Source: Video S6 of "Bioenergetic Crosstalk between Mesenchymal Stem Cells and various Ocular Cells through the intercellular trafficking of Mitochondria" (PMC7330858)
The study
The authors co-culture human mesenchymal stem cells (MSCs) with ocular cells (corneal endothelial cells, the mouse photoreceptor line 661W, or the retinal pigment epithelium line ARPE-19) and follow mitochondria labelled in the MSCs, to learn whether they enter the other cells and what becomes of them.

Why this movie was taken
It belongs to the part that follows labelled mitochondria in recipient cells over days of culture; the text cites it for day 8 or later. Live time-lapse, one panel, fluorescence over a grey transmitted-light image. Green is Mito-COX8-GFP, expressed in the MSCs before co-culture, so it marks MSC-derived mitochondria. Magenta is not explained in the frames; it is probably the lysosome label of the recipient cells, but this is unsure. The recipient cells are probably 661W; corneal endothelial cells are possible. The printed label reads "GFP+ mitochondria in bubble-like structure", and a white arrowhead marks one such object. Scale bar 20 µm. Frame interval and duration are not given.

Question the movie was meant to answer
Where are the green mitochondria at this late stage, and what happens to them over time?

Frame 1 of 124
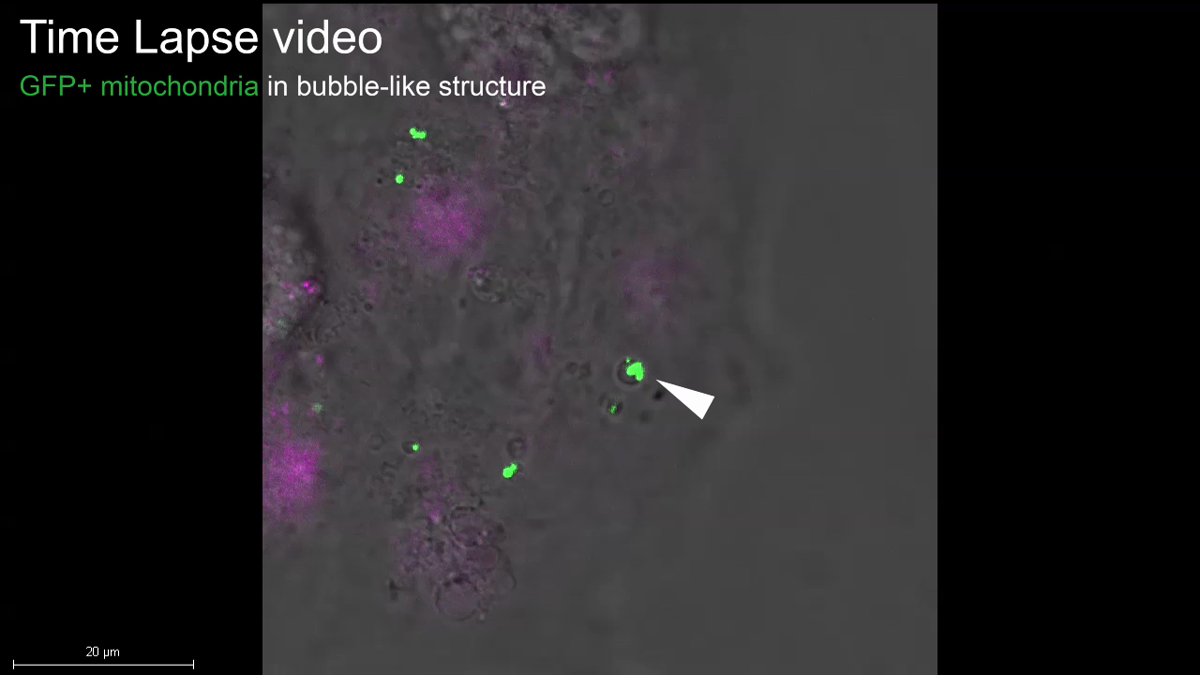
The recipient cells, probably 661W photoreceptor-line cells, have shared a dish with MSCs whose mitochondria carry GFP in the matrix, delivered there by the COX8 targeting sequence. Recipient cells should not make this GFP themselves, so each GFP-positive body reports material that originated in an MSC. Healthy mitochondria normally form mobile tubules that fuse and divide. Donated ones could join the host network, be degraded through autophagy and lysosomes, or be expelled, and the movie asks which fate they meet after a week or more.

At this stage the MSC-derived mitochondria persist as a few isolated, compact bodies, with no tubular network, which suggests they are fragmented or clumped. The arrowed cluster, about 2 µm across, sits to one side within a round vesicle of roughly 3 µm, and a smaller neighbouring vesicle holds a fainter remnant. The second marker, possibly lysosomal, forms diffuse patches and scattered puncta elsewhere and does not visibly surround the arrowed vesicle. Because GFP dims in acid, the bright cluster is probably not in a strongly acidic compartment.

The vesicle could be a vacuole, a bleb or a shed extracellular body. Cell borders are too faint here to settle whether it lies inside a cell, and one frame cannot show whether it is being kept, digested or released.

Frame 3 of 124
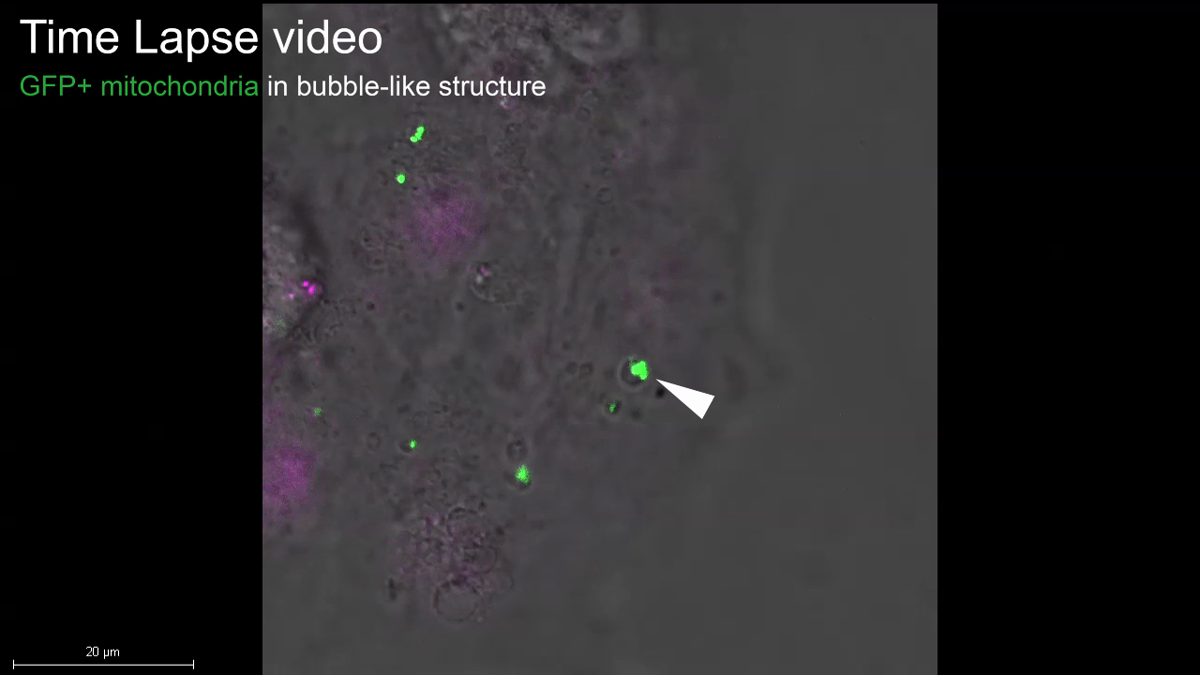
The MSC-derived mitochondria turn and shift as compact bodies, and none stretches into a tubule or visibly joins another. In the arrowed vesicle the cluster changes outline and stays against the same side of the wall, while the vesicle stays closed and moves little. That would suit a clump loosely held in fluid, though rotation and real reshaping look alike here. The doublet in the upper part of the culture also swings to a new angle.

The lower body moves furthest, about 1.4 µm. It goes from two-lobed to round to ragged-edged, probably by tumbling through the focal plane, although loosening of the clump is possible. Such small, uncoordinated movements suggest passive jostling more than motor-driven transport, but the unknown frame interval prevents a firm choice.

The possible lysosomal signal weakens across its diffuse patches, most likely through bleaching or focus drift, so it does not show lysosome loss. GFP shows no clear sign of digestion.

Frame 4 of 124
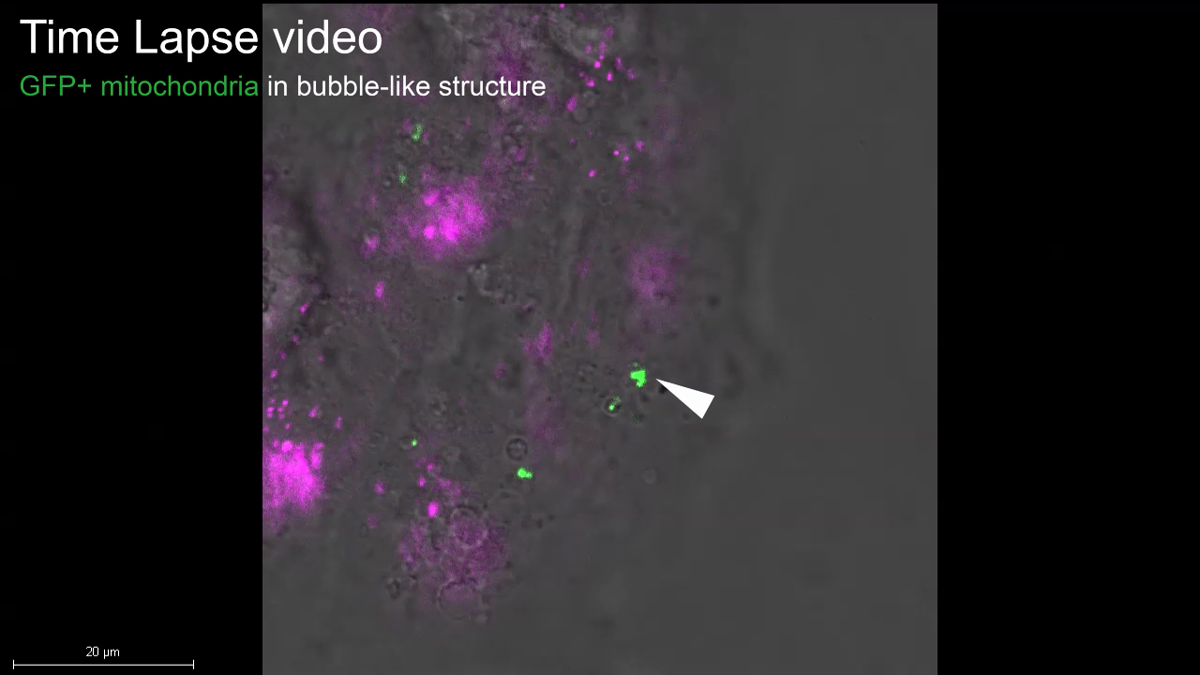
The recipient cells now reveal a rich population of punctate organelles, gathered in dense clusters with single puncta scattered outward. That arrangement suits lysosomes around a cell centre, although the marker remains unconfirmed. Their sudden appearance across several cells, while the two upper GFP bodies dim in place and the faint body at the far left disappears, points to a change of focal plane rather than new lysosomes or mitochondrial digestion. The marker's return also makes bleaching an unlikely cause of its earlier weakening.

Even with these organelles in view, none clearly overlaps or encloses an MSC-derived mitochondrial body, so the movie still gives no evidence of lysosomal delivery. The arrowed cluster stays bright and compact, shifted by less than 1 µm, although its vesicle wall is now hard to see. The lower body is sharply two-lobed again, which favours tumbling or defocus over the loosening considered earlier.

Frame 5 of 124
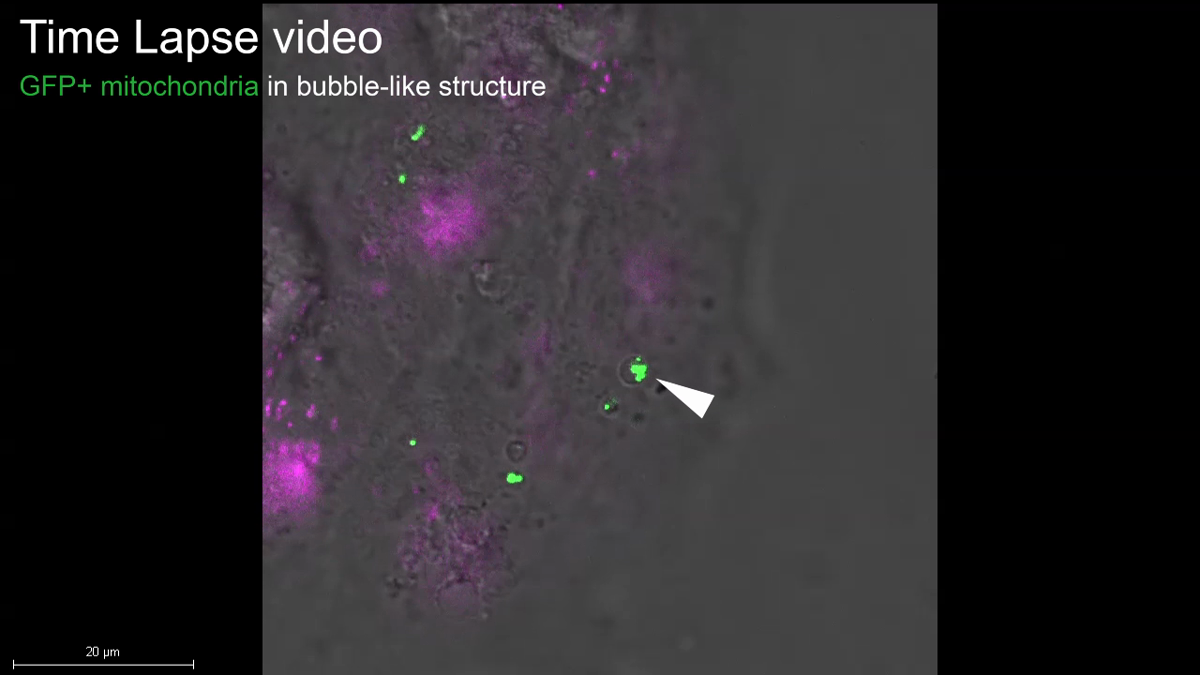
Most MSC-derived mitochondria and the possible lysosomes appear to occupy different depths. As the GFP bodies brighten and the arrowed vesicle's wall returns, the recipient cells' puncta blur. This supports the focal shift inferred earlier and argues against digestion as the cause of the dimming. The separation in depth gives little support for lysosomal delivery and would suit vesicles bulging from or resting on the cells, although vacuoles at another level inside them remain possible.

The arrowed vesicle, about 3 µm across, still holds its cluster against one side, with a small GFP speck beside the main clump. A faint spot was already there in the previous frame, so this need not be new fragmentation. The lower body shifts about 1 µm while the GFP-free vesicle beside it stays put, so the two are probably not physically linked.

Another round vesicle without GFP, near the culture's centre since the start, regains its outline. In the first three frames it bore sharp marker-positive granules at its edge, now fainter, while the arrowed cluster was sharp too and had none around it. Such vesicles can therefore exist without donated mitochondria, and the missing marker around the arrowed one is not simply a matter of depth.

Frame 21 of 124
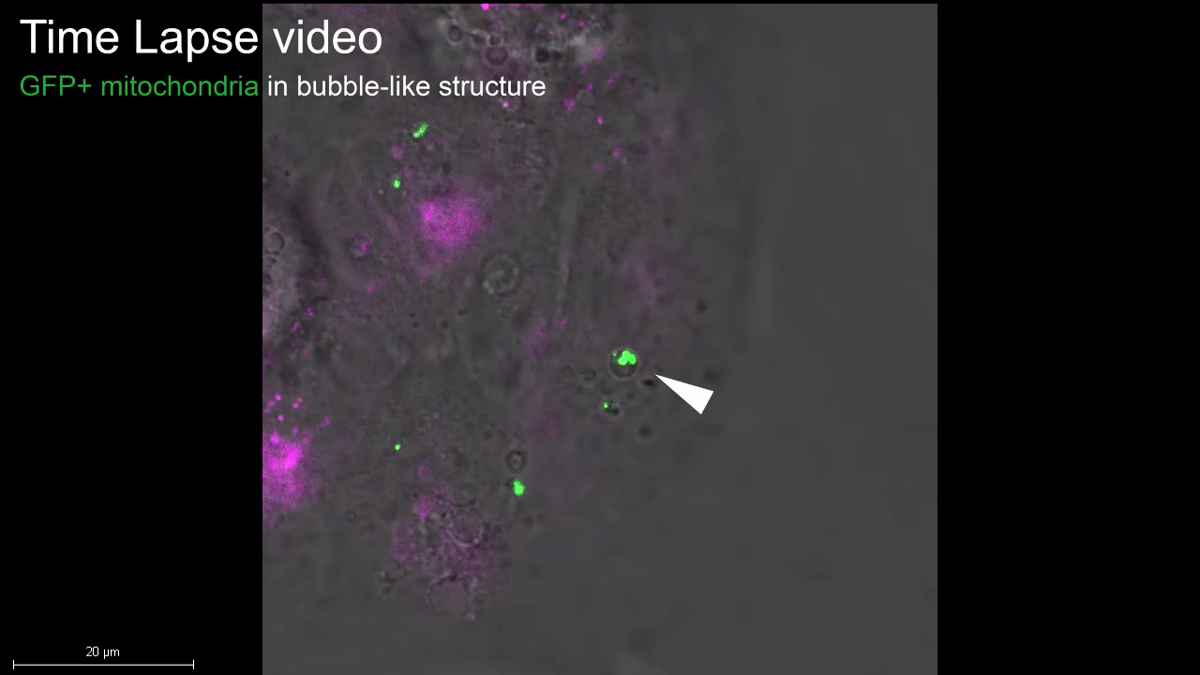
The vesicle carrying the MSC-derived mitochondria moves as a sealed unit. It shifts about 1.4 µm with its cargo inside, while the smaller vesicle beside it barely moves. Its cluster swings from the side of the wall toward the top yet stays compact and eccentric, with a speck still beside it, so the vesicle is probably rolling or its clump is sliding along the wall. GFP stays bright, giving no sign of acidification or release.

The isolated speck drifts about 1.7 µm mostly one way, while other bodies move in different directions, which excludes simple stage drift. Slow cell shape change or fluid flow could carry them. The lower body and its GFP-free neighbour both shift about 1 µm the same way, their gap narrowing and reopening, which weakens my earlier view that they are unlinked, though shared support would suffice.

The central GFP-free vesicle now appears as a full granular sphere, about 4 µm across, and others are visible in cells at the edges. Vesicle formation probably does not require donated mitochondria.

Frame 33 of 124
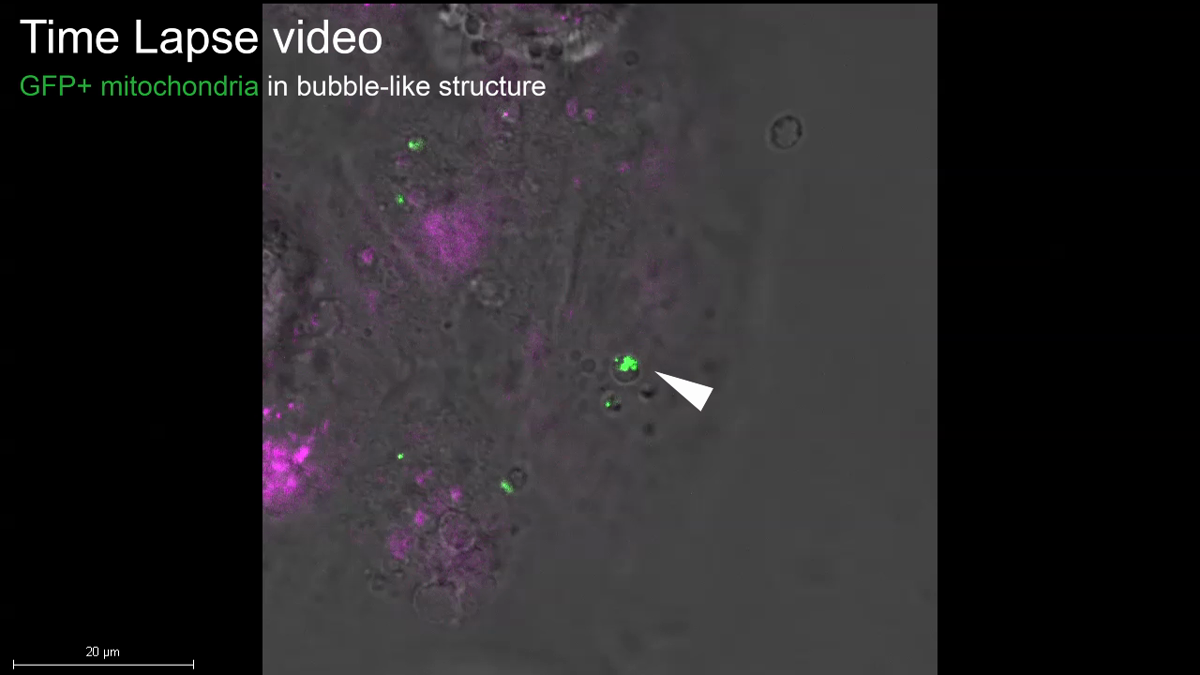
The upper recipient cell is probably shifting its contents as a unit. Its diffuse marker patch, the two upper MSC-derived mitochondrial bodies and the central GFP-free vesicle all move about 1.5-2 µm in roughly the same direction, while the arrowed vesicle moves under 1 µm and its small neighbour hardly moves. Stage drift would carry everything equally, so those upper bodies are probably inside or attached to that cell. A marker-positive spot now lies beside one of them, but contact without clear overlap does not show lysosomal delivery.

The arrowed cluster stays bright and enclosed, though more lobed, which could be rotation or loosening. The lower body swings from below its GFP-free neighbour to lie against its side as that vesicle moves toward it. They may be tethered, but they do not merge.

A GFP-free vesicle, about 3.5-4 µm across, comes in from the field's edge beyond the visible cell margin and travels about 9 µm within one frame. It is probably a floating, cell-derived body, so the arrowed vesicle could also be extracellular.

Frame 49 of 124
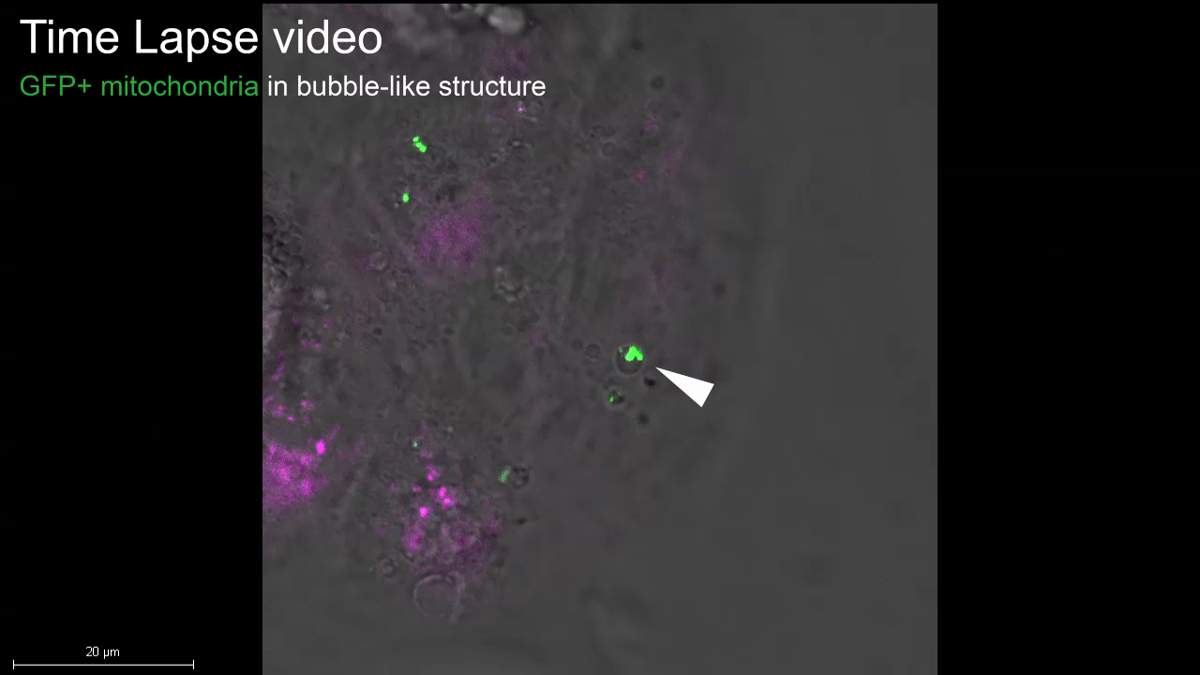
The arrowed vesicle behaves as a body held by the cell layer. The GFP-free vesicle beyond the cell margin supplies the comparison: it drifts some 40 µm, blurs and leaves the field, confirming that it floats free. Over the same interval the arrowed vesicle shifts only about 1 µm, in much the same direction as its two small neighbours. It is therefore probably inside a recipient cell or stuck to its surface, which weakens my suggestion that it could be a similar loose body. Its cluster of MSC-derived mitochondria rotates or reshapes into a few blunt lobes but stays bright and enclosed, so neither release nor strong acidification is visible.

The lower GFP body and the isolated speck both dim late in the interval, just as the nearby recipient cell's puncta sharpen, while the upper doublet brightens. That suits a change of depth better than digestion. The speck deserves more doubt, because it fades to about a third of its earlier brightness with puncta close by, although without clear overlap; entry into an acidic vesicle would look similar. The upper cell's marker patch loses over a third of its signal, through bleaching, marker loss or focus, so missing marker becomes weaker evidence from here on.

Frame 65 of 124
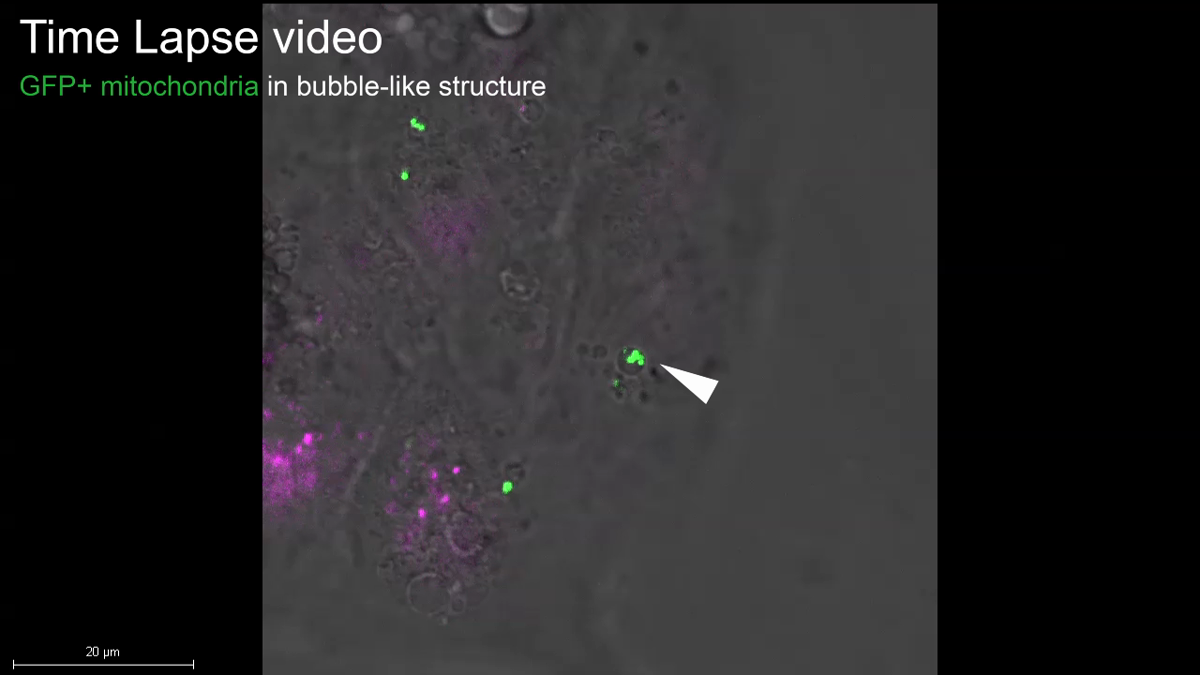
The lower MSC-derived mitochondrial body is not being steadily digested: its GFP flares, fades almost completely, then returns as a bright, compact spot. Irreversible breakdown would not reverse, so the body is probably bobbing or tumbling through the focal plane, though a passing pH change could also dim GFP. The nearby recipient cell's puncta stay fairly sharp throughout, so my earlier reliance on a general focus change is too simple; the body itself probably moves in depth. It also swings from the side of its GFP-free neighbour to below it, staying close, as a loose tether would allow. The isolated speck dims further to a trace and now sits at the edge of a small round vesicle.

The smaller GFP-containing vesicle closes in on the arrowed one: its speck goes from about 5.5 to 3.5 µm from the cluster. The approach starts before loose material drifts past, so that material did not cause it, and the two vesicles may be linked or share a flexible support. The arrowed cluster appears as several rounded lobes, which suits loosening or rotation, but it remains bright and enclosed, and its vesicle barely moves as the debris passes, again favouring attachment to the cell layer. The two upper bodies advance about 2-2.5 µm together, well ahead of their cell's diffuse marker patch at under 1 µm, so they may sit in a more mobile part of that cell.

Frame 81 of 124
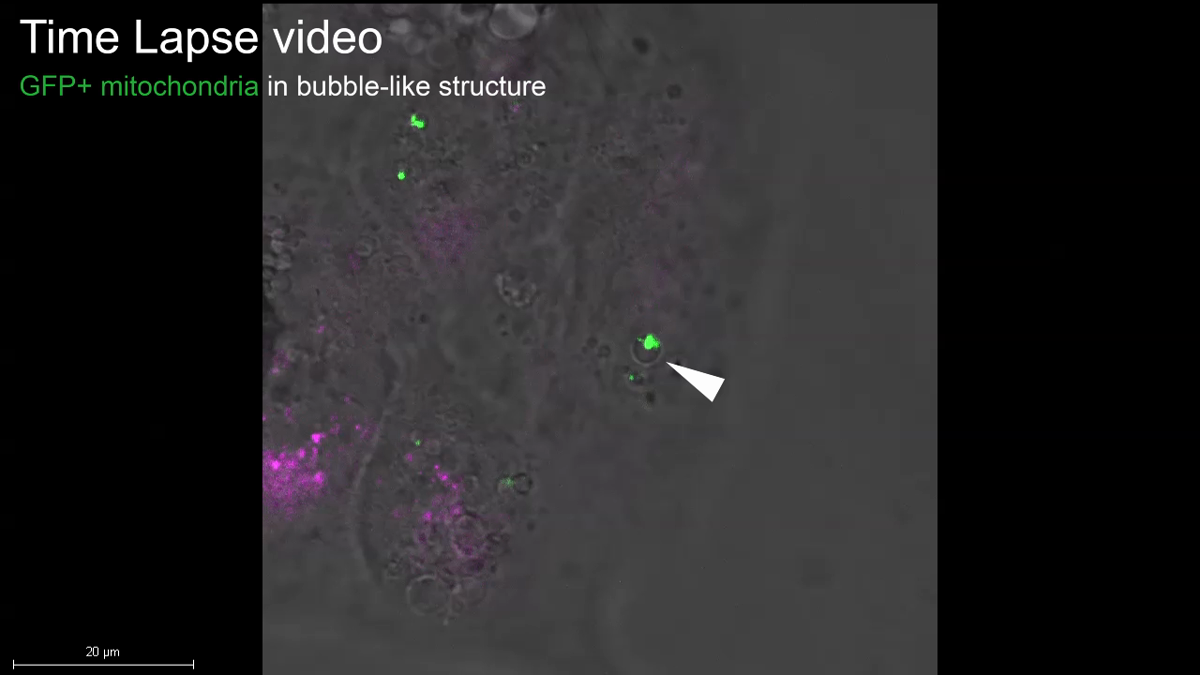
The arrowed vesicle carries its MSC-derived mitochondria about 2 µm toward the cell-free area, and the smaller GFP-containing vesicle beside it follows by nearly as much. The small GFP-free bodies on their other side move under 1 µm, so the gap widens. The two GFP vesicles are probably joined to each other or to the same piece of cell surface. Cell spreading, crawling or local drag could move them, and nothing shows the vesicle detaching.

The lobed cluster ends as one compact mass against the vesicle wall, still bright. That favours rotation over the lasting loosening I considered earlier.

The lower body dims, recovers as a two-lobed spot, then stays faint and diffuse while swinging to its GFP-free neighbour's side. Reversible defocus remains likelier than digestion.

Within the punctate recipient cell, the isolated speck, reduced to a trace in the previous interval, becomes clearer again beside the same small vesicle. Its partial return argues against irreversible digestion, although a pH change is not excluded. Puncta lie nearby but do not clearly overlap it, so lysosomal delivery remains unproven.

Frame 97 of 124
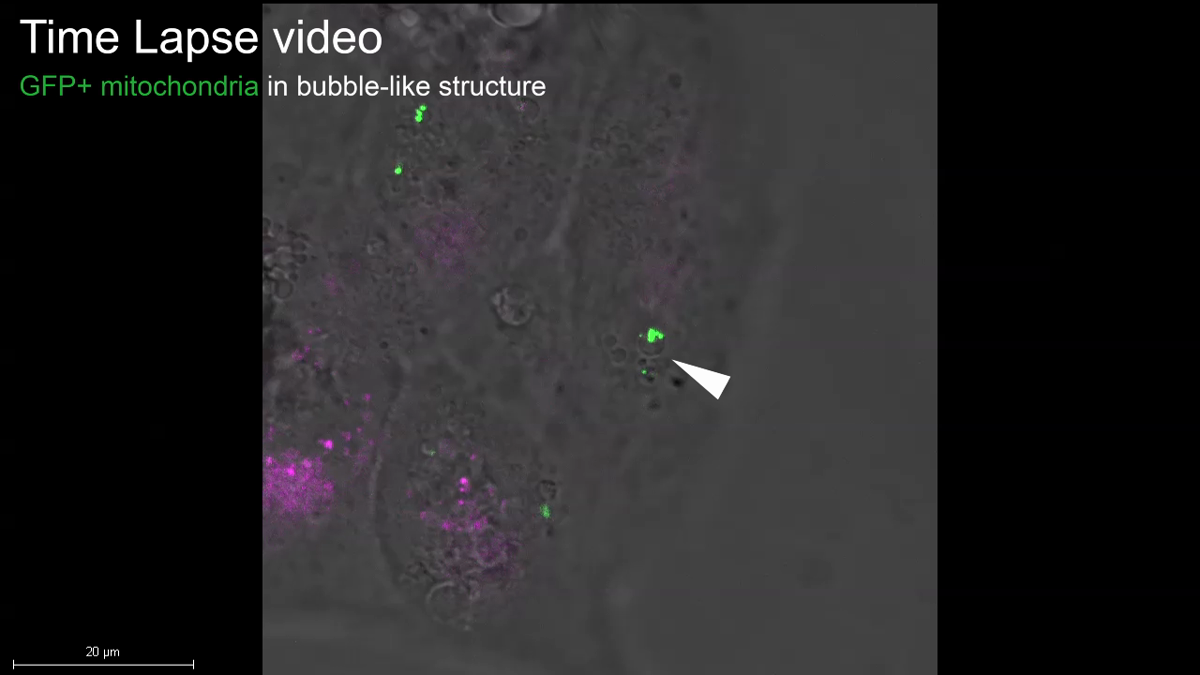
The recipient cell with the punctate marker shifts as a unit toward the cell-free area, and the lower MSC-derived mitochondrial body goes with it. Its large vesicles, the isolated GFP speck and the GFP-free vesicle at its margin all move about 2-3 µm in a similar direction, while the upper GFP bodies move about 1 µm or less in a different one. The lower pair is therefore probably held by this cell, inside it or on its surface. The speck's shared movement likewise suggests that it belongs to this cell. The lower GFP body itself travels about 5 µm, because it also swings from its neighbour's side to below it. It fades to a haze, returns bright, then dims again, as repeated movement through focus would produce.

The arrowed vesicle moves under 1 µm and its cluster turns lobed again, still bright and enclosed. The smaller GFP vesicle moves about 1.5 µm to lie beneath it, and the GFP-free bodies close much of the gap. This suits a flexible shared attachment. No marker-positive organelle clearly encloses a GFP body.

